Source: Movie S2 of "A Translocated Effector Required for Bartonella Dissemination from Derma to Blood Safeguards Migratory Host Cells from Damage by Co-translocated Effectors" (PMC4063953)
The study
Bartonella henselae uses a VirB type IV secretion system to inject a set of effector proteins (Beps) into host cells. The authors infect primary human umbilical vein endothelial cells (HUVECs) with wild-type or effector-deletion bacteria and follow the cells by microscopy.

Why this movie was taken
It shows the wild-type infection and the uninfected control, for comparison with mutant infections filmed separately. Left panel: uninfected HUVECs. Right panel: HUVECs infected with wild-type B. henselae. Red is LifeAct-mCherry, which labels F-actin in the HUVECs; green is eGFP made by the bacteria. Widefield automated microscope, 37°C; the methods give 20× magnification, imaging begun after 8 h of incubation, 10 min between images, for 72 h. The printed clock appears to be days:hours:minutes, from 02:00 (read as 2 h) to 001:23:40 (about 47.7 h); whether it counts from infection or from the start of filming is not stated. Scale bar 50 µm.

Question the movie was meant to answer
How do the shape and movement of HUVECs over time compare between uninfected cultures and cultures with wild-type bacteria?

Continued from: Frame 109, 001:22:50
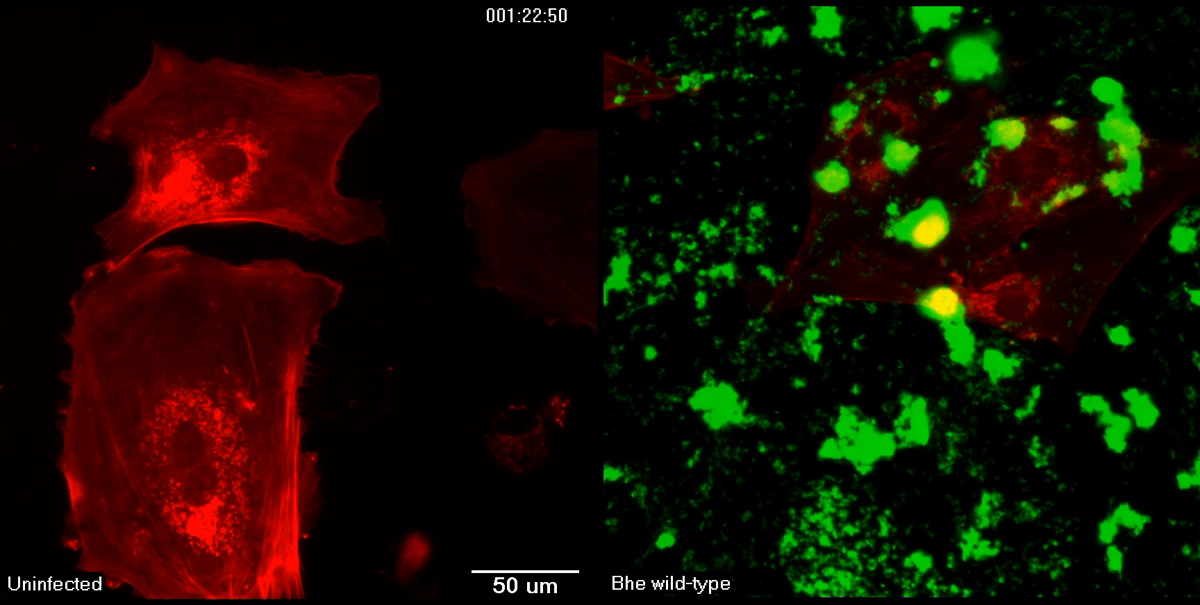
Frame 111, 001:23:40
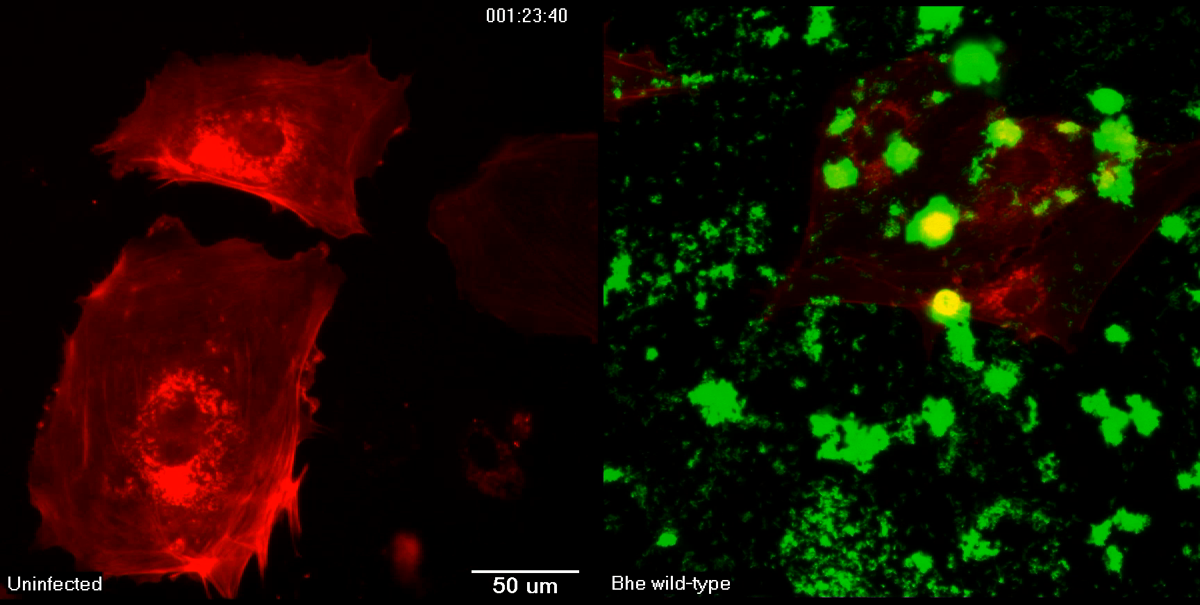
The control cells end the movie by parting. The third cell's corner still touches the central cell at 23:20, when the central cell pushes a small lamella under it. By 23:40 that contact is gone, and the third cell's actin arc has straightened into a thicker, spiky edge. Its opposite side spreads and its nucleus moves about 20 µm, so the contracting flank probably becomes the rear again. The central cell's nuclei follow by about 15 µm. Its rear withdraws into view with spiky points, where flank fibres converge on what are probably its last loaded adhesions, and a side lamella spreads by about 15 µm.

The isolated infected nucleus shifts by under 10 µm and the aggregates by under 5 µm. Across the movie, wild-type-infected cells stay spread, gather bacteria and keep releasing edges and processes, but travel far less than controls. No labelled infected cell is seen to break into large fragments; the nearest thing was the isolated cell's thin, beaded tail, which held for hours before shortening. Wild-type infection may therefore restrain travel and delay some rear release without blocking it, although crowding, few well-labelled cells and motile dim cells prevent a firm attribution.

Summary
HUVECs crawl by balancing edge protrusion, adhesion and actin contraction. Through 47.7 h, the control cells repeatedly load one flank with bundled actin, withdraw it and spread elsewhere, as when the central cell shifts its contractile focus between flanks from 09:50 to 13:00 on day 1. Their contacts form and break; a border built by 19:40 is gone by 23:40. One small control cell rounds up at 06:50, and its bright remnant is later drawn toward the central cell's nuclei.

The wild-type-infected cells migrate at first as fast as controls (to 06:10). They then join into a small group by about 12:50, where nuclei mostly shift about 10 µm or less per interval, with bursts of about 15 µm by 01:30 and 25 µm by 05:20 on day 1. They still retract processes (20:30), withdraw a lower body (from about 03:00 on day 1) and open and reseal gaps. Small bacterial clumps over them merge beside nuclei into fewer, rounder aggregates that overlap LifeAct from 08:30 and persist to the end. This fits host-driven gathering and the actin-dependent uptake of whole aggregates known from other work (PMC3197191), but this movie does not prove uptake or Bep action.

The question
The movie answers partly. Uninfected cells constantly change outline, direction and neighbours. Infected cells spread broadly and stay grouped, with slower, smaller moves. From 06:10 to 23:40 on day 1, summed between notes, the central control nuclei travel about 440 µm (roughly 11 µm/h) and the isolated infected nucleus about 135 µm (roughly 3 µm/h); before that both cover about 35–40 µm. End to end they finish only about 115 and 90 µm from their starts, so the contrast is mainly in path length and turning. Infected rears do release, though the isolated cell's tail tip holds one spot from about 15:10 to 20:50, then becomes a beaded strand that lasts into the second day. No labelled infected cell divides into large pieces. In other work, BepC impairs rear detachment and fragments migrating cells, and BepE counterbalances it (PMC7842960); in the companion infection lacking BepE, a cell stretches into two bodies joined by a thin neck. Few bright cells, crowding and dim HUVECs prevent attributing the slowing to infection: one dim infected cell still moves about 50 µm by 07:40, and some later clumps travel 20–60 µm. LifeAct brightness cannot be compared over time, because the infected panel appears to be rescaled.

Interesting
First, by 10:20 and 23:40 on day 1, the upper aggregate has a LifeAct-positive core inside a bacterial shell. Equally bright clumps outside labelled cells show essentially no LifeAct, arguing against simple bleed-through. Host actin or trapped reporter could fill the core (moderate confidence). Confocal imaging with phalloidin and inside/outside bacterial staining would test this.

Second, infected cells keep long-lived contacts that reseal, while control contacts last only hours. Infection might stabilise junctions, or crowding might (low confidence). Density-matched cultures imaged with VE-cadherin reporters and a label for every nucleus, including a VirB mutant, would separate these.

Third, control cells often turn away from the flank that gathers dense actin, and spread where bundles loosen. Local contractility may therefore set the rear (moderate confidence from few cells; forces not measured). Traction-force imaging and local optogenetic RhoA activation would test whether contraction comes first and is sufficient.

